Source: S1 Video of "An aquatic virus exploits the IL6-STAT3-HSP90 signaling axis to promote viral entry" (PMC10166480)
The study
The authors use cultured fish cells and live fish to ask how temperature and host signalling affect infection by GCRV, a non-enveloped double-stranded RNA virus. One part asks what VP7, an outer capsid protein of the virus, does to host cells.

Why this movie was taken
It is the control for a companion movie of cells given a VP7 plasmid. CIK cells (grass carp kidney line) were transiently transfected with the empty vector, written pSDred-N1 in the caption (probably pDsRed-N1), so no VP7 is present; no virus infection is mentioned. Live imaging was on a Nikon confocal laser microscope system. Single panel: grey is the transmitted-light view of all cells; orange is taken to be the red fluorescent protein made from the vector, though the paper does not explain the colours. Scale bar 20 µm. There are 163 frames; frame interval and total duration are not given, and no clock is printed.

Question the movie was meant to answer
Without VP7, how is the fluorescent protein distributed, and how do the cells that make it look and behave over time?

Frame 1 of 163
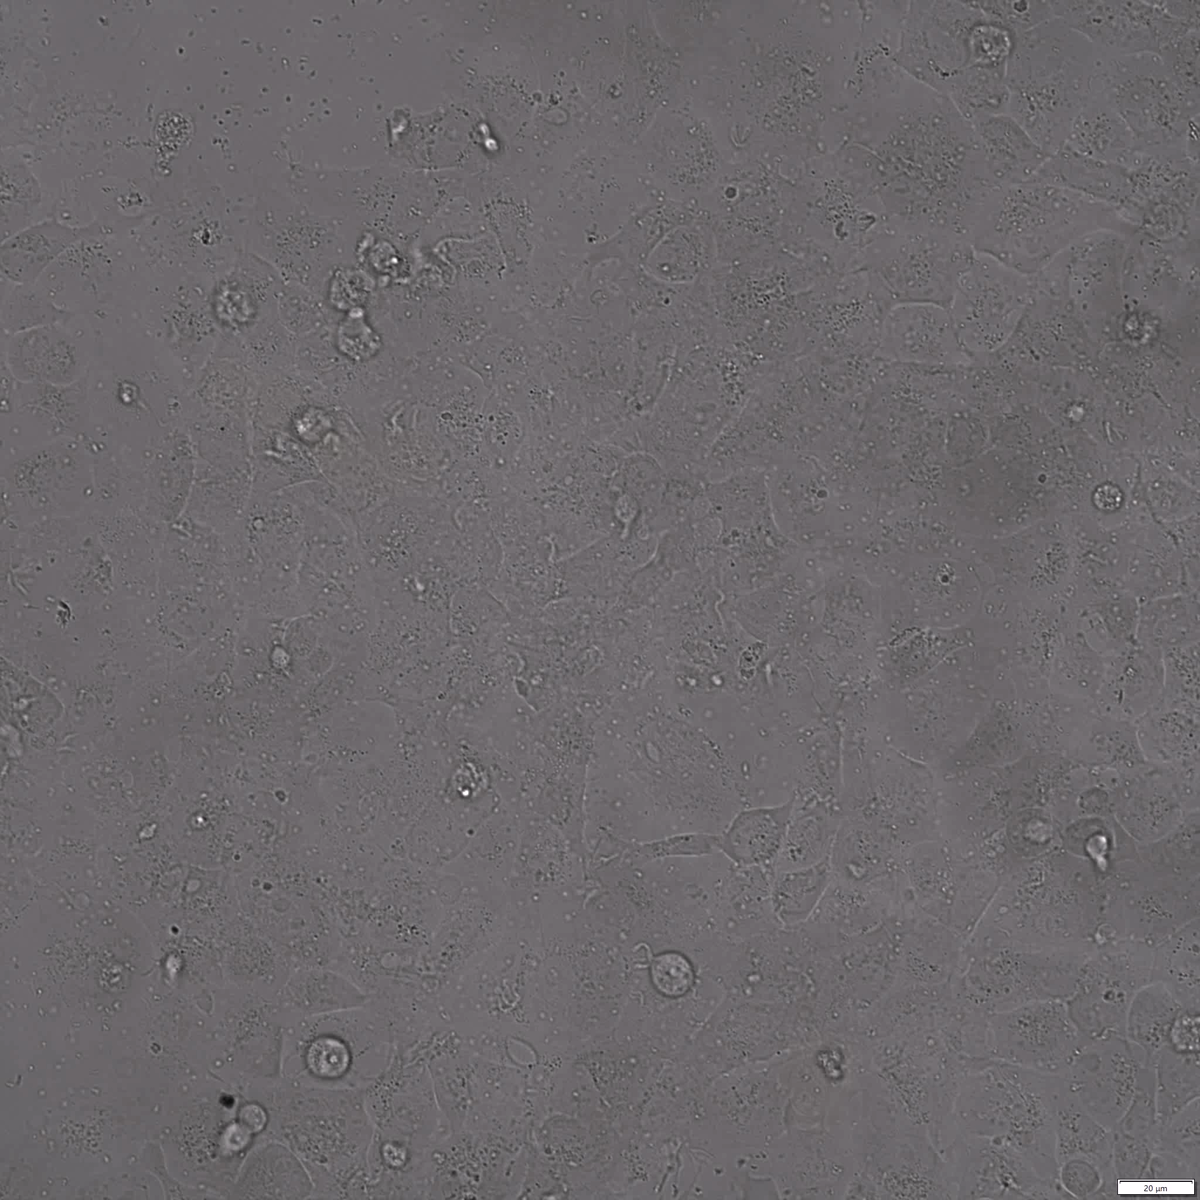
CIK cells are adherent grass carp kidney cells that spread into a thin sheet, and here they form a nearly continuous monolayer. Their flat edges meet or overlap, and granules, probably vesicles, mitochondria and lipid droplets, gather around paler areas that are likely nuclei. One cell is drawn out into a long, narrow process, so the sheet includes elongated as well as broadly spread cells.

The cells that took up the empty vector should transcribe the reporter gene in the nucleus and translate it in the cytosol. In other cells, DsRed without a targeting partner spreads through the cytoplasm and often the nucleus, and it glows only after assembling into tetramers and slowly maturing its chromophore. The experiment asks where this protein goes, and how its host cells fare, when no VP7 is present.

At this point no cell shows clear reporter signal, so transfected cells cannot yet be told from their neighbours; the protein may be absent, immature or below detection. Most cells remain attached and spread, but scattered cells are round and refractile, some smooth and some granular or clustered. These could be dividing, loosely attached or dying, perhaps from transfection stress. VP7 cannot be the cause, so they set the background against which the companion movie must be judged.

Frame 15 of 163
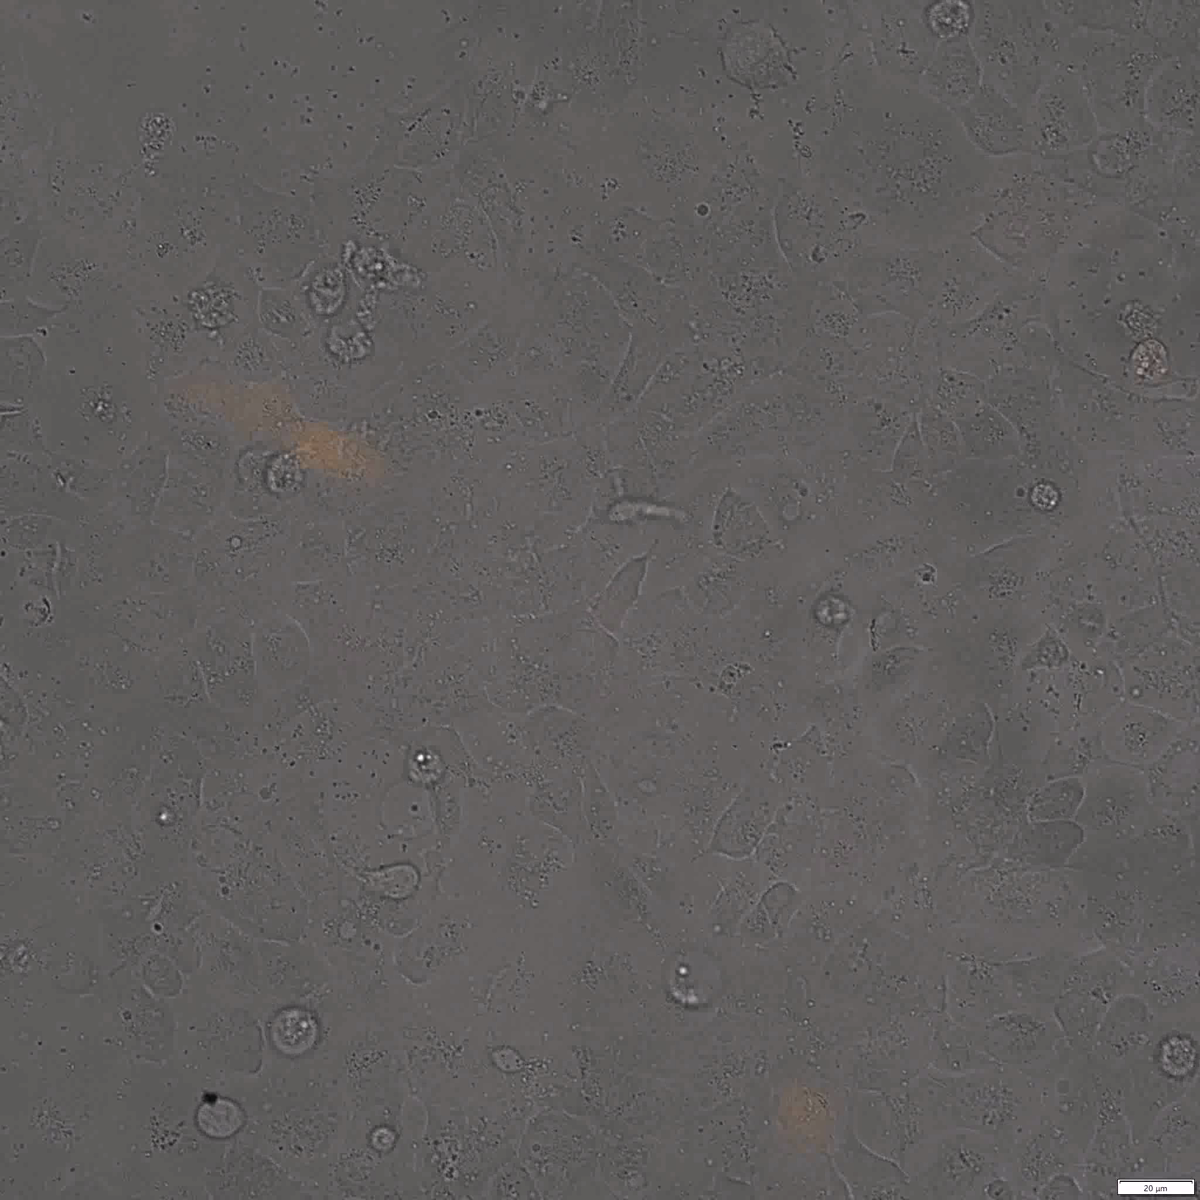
A few CIK cells now hold enough mature DsRed to be seen, which marks them as transfected. Two adjoining flat cells, or possibly two lobes of one, brighten steadily, as does a separate cell in the lower part of the sheet. The rise is already evident before the transmitted light dims, so it reflects accumulating protein: synthesis, tetramer assembly and chromophore maturation are outpacing loss. If the pair are two cells, they may be sisters that inherited plasmid from one parent, though no division was seen.

The protein fills the cell bodies diffusely, as expected without a targeting partner. Its brightest patch probably lies over the thicker nuclear region; aggregation is less likely but not excluded.

These expressing cells stay spread. Meanwhile, an unlabelled round cell loses its granular texture and becomes a clear balloon with a compact bright remnant, suggesting death without VP7. A granular round cell near the sheet's edge shows faint signal, either reporter or autofluorescence.

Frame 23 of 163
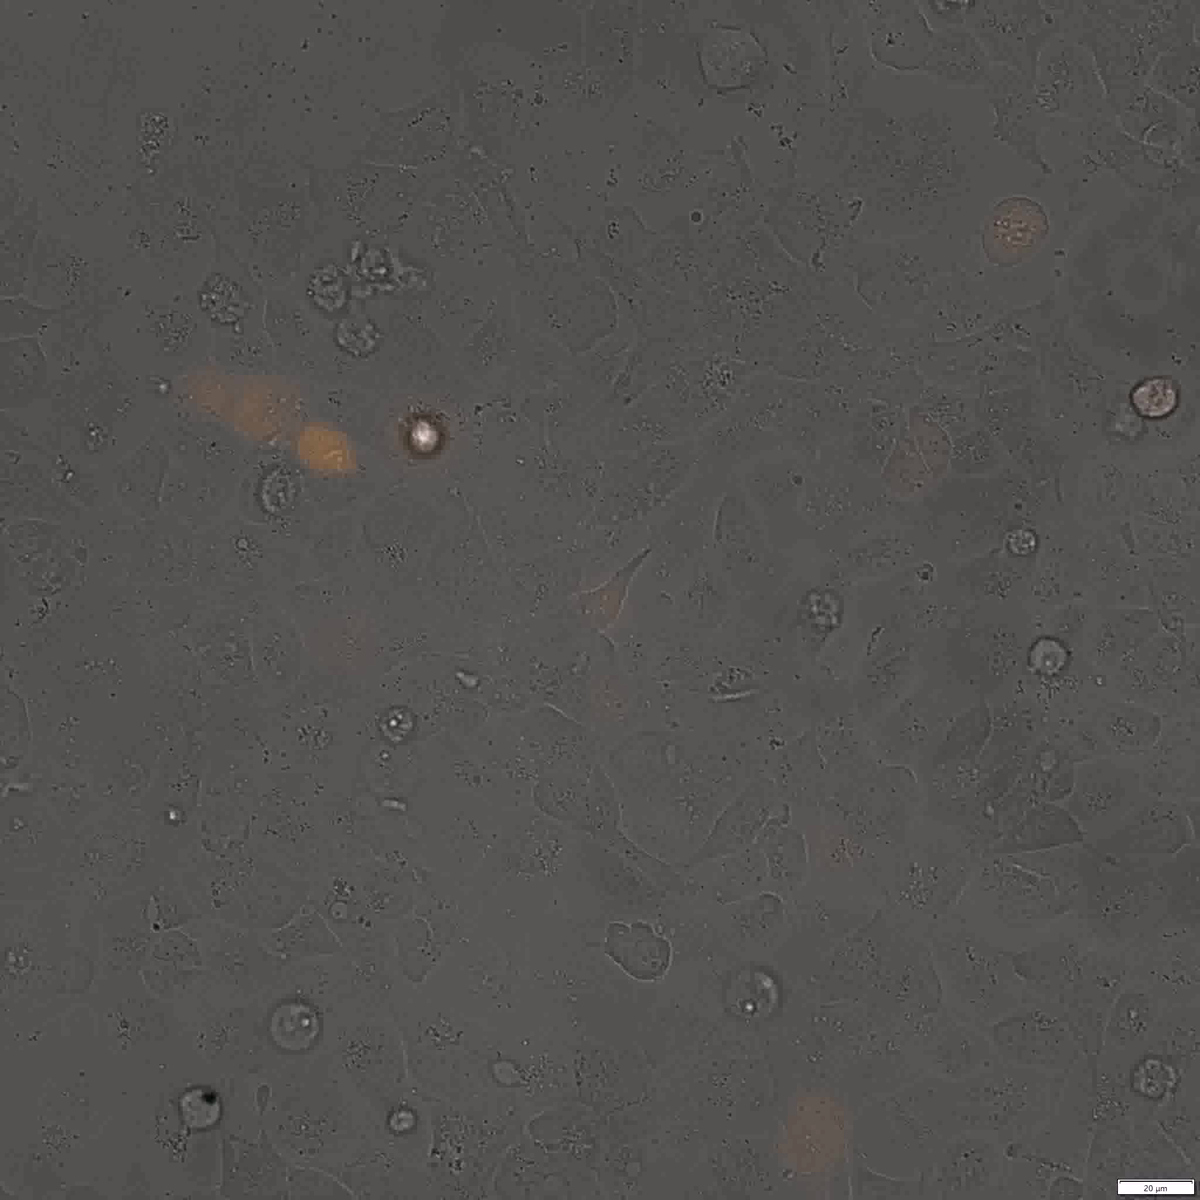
A strongly expressing CIK cell loses its hold on the sheet. The brighter fluorescent area first frays at one edge, then quickly gives rise to a round, refractile, DsRed-positive body that lingers beside a compact neighbour. It then moves away, trailing thin strands, probably retraction fibres, and leaves focus. The earlier "pair" therefore probably contained at least three cells. Detachment or early death fits better than mitotic rounding, since the body drifts off and no division is seen. Its intense signal partly reflects rounding, which packs the same protein into a thicker body.

More transfected cells emerge, including a spindle-shaped cell and several faint, flat ones, although dimmer transmitted light also makes weak signal easier to see. One faint cell in the upper sheet contracts from flat to round and granular, while the lower expressing cell stays spread and diffusely labelled. Rounding thus happens without VP7, perhaps from transfection, DsRed or imaging stress. An unlabelled cell also rounds up, so DsRed is not required.

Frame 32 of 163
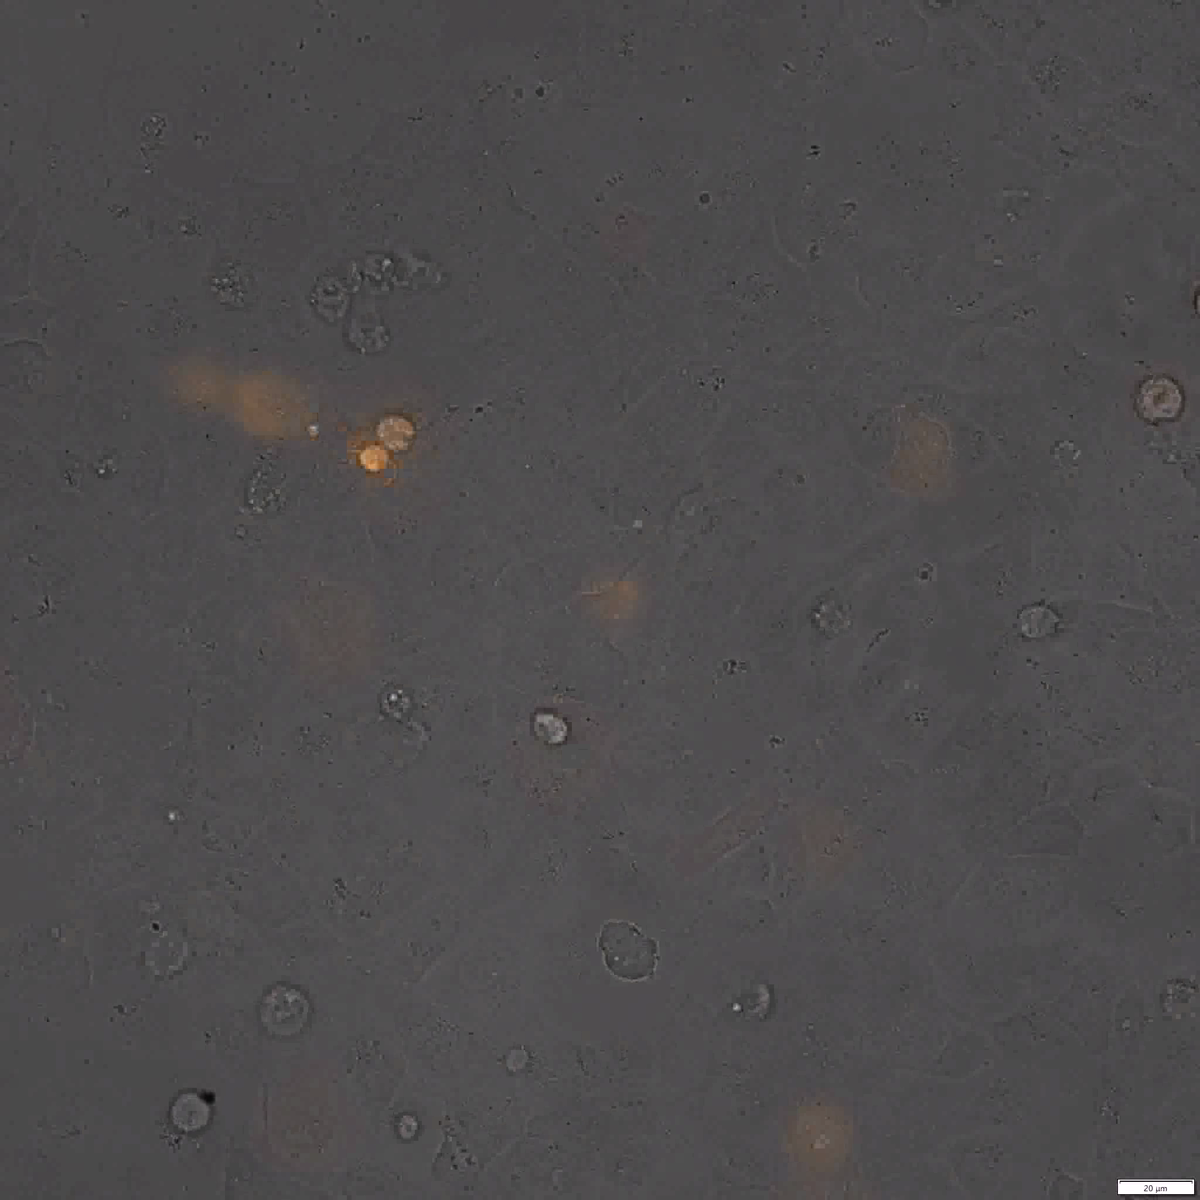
A second strongly expressing CIK cell gives up its spread shape. It stays flat at first, then contracts into a smaller, brighter body and soon becomes round and refractile, leaving strands and small fragments around it. Actomyosin contraction with loss of substrate adhesion probably drives this, and concentrates existing DsRed. The earlier round body stays nearby, shifting back and forth as if loosely tethered, so my note that it moved away described only a brief excursion. The two now touch, but they rounded separately and are not newly divided daughters. Early death remains likely but unproven.

A third round cell appears near the middle of the sheet, close to where a faint flat patch had been, and carries weak label itself, so a low expresser has probably rounded too. The granular cell in the upper sheet loses its signal and outline within a few frames, through lysis, detachment or defocus, while the unlabelled balloon collapses around its remnant.

Other expressing cells remain flat and diffusely labelled. More faint ones emerge, including one beneath the third round cell, although their abrupt, shared brightening at the end may partly reflect focus or exposure. High expression may add stress, but VP7 is not needed for rounding.

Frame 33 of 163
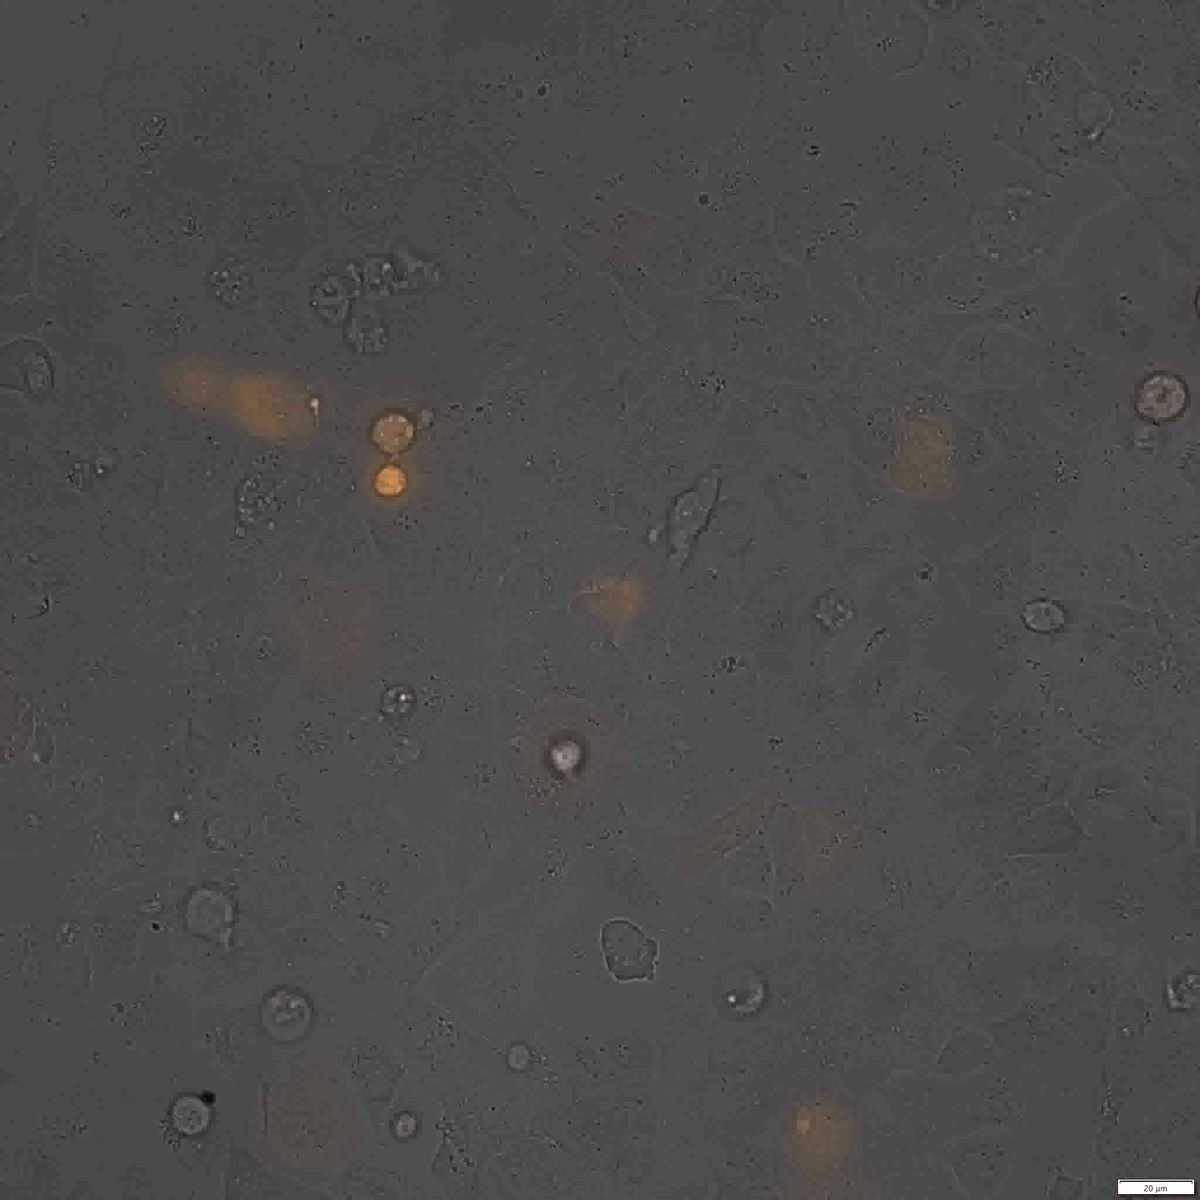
The two rounded, DsRed-positive cells now sit apart as separate smooth spheres, evidence that their hold on the substrate is weak. The brighter one has slipped by about 8 µm while its partner stays in place, and at most a thin link remains between them. Both still hold concentrated reporter, so their membranes are probably largely intact, and dying cells at an early stage remain plausible. The fragments I described around the second cell have largely gone, so some were probably image residue rather than retraction fibres.

The weakly labelled third round cell also shifts, while the flat label beneath it stays put. It probably lies loosely on top of that cell.

Other DsRed-expressing cells remain spread and diffusely labelled, with no clear gain in signal. A spindle-shaped unlabelled cell gains a distinct outline, well beyond the slight sharpening of the rest of the image, so its edges are probably lifting from the substrate. Several oval unlabelled cells also look clearer, but those changes are too small to call.

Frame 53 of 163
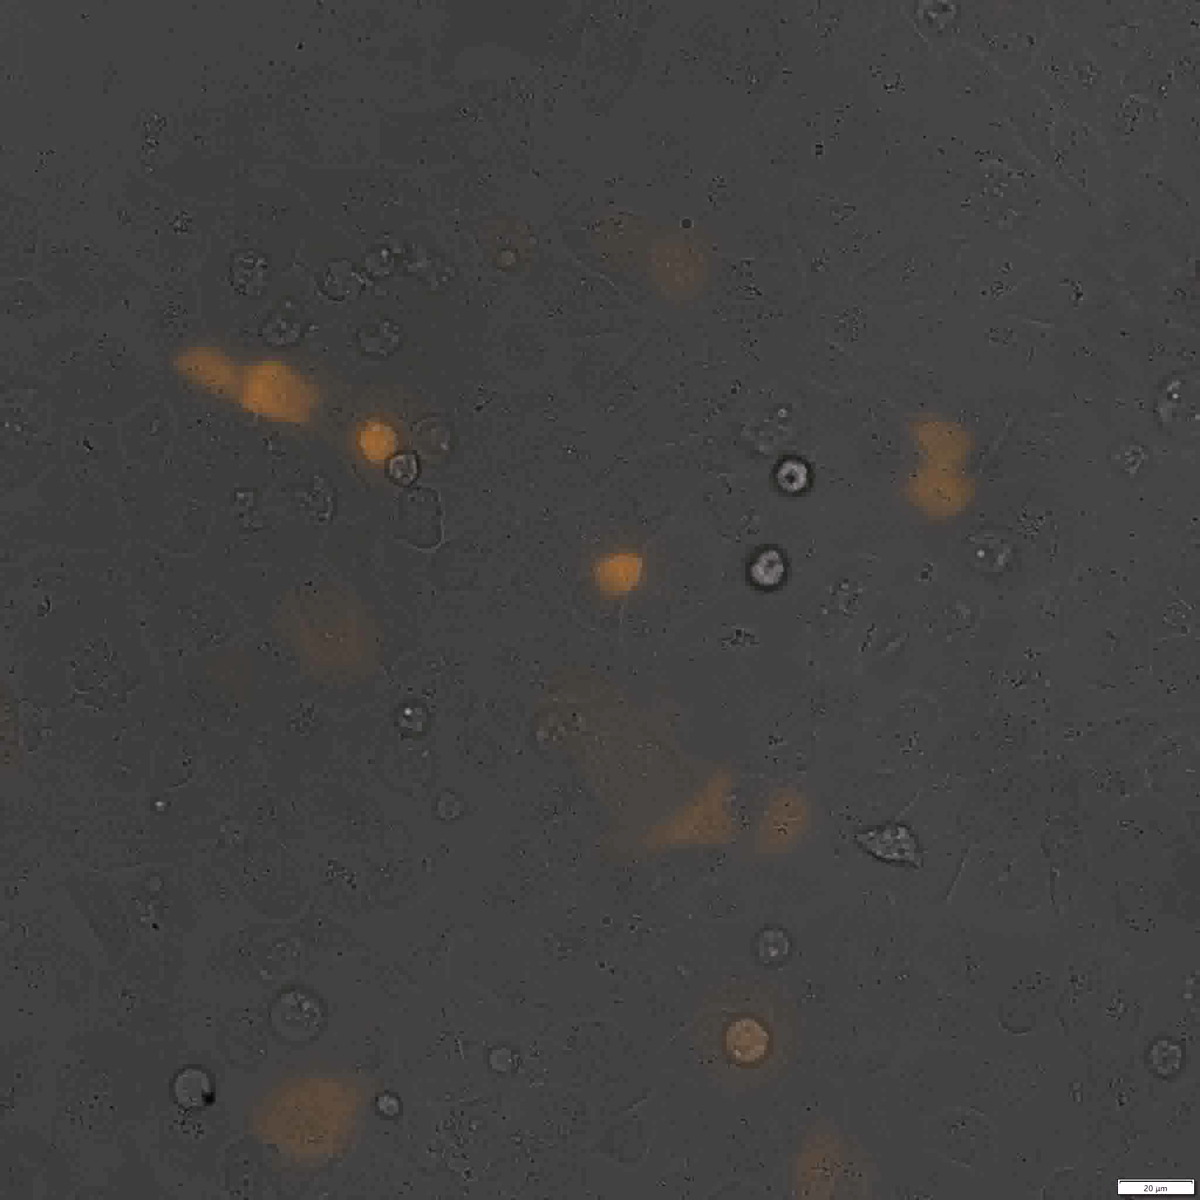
Rounded CIK cells now meet different fates, while DsRed keeps building up in many spread cells. The two rounded expressing cells come together again. One soon loses its signal and leaves a pale, granular remnant, suggesting membrane rupture and protein leakage; the other becomes a lumpy, intensely labelled body, then a smoother sphere. Lysis and apoptotic-like condensation fit best, though drift out of focus could contribute. The weakly labelled third cell turns lumpy and pales to a granular remnant too. A round expressing cell also emerges near the bottom of the sheet, while flat signal remains nearby, so that patch probably held more than one cell.

The compact central cell contracts and brightens, keeping a thin tether. The flat left pair, lower-left cell and spindle-shaped expressing cell also brighten, but one faint neighbour barely changes, so shared exposure cannot explain everything. The right-hand cell becomes two-lobed, perhaps by division, but no mitotic rounding is seen.

The unlabelled elongated cell rounds up within about two frames. It stays one body of similar size while two neighbours, first seen as flat outlines, become round beside it, so clustered rounding or arrival fits better than division. Elsewhere, an unlabelled round cell becomes angular and extends a process, probably respreading, so rounding need not mean death.

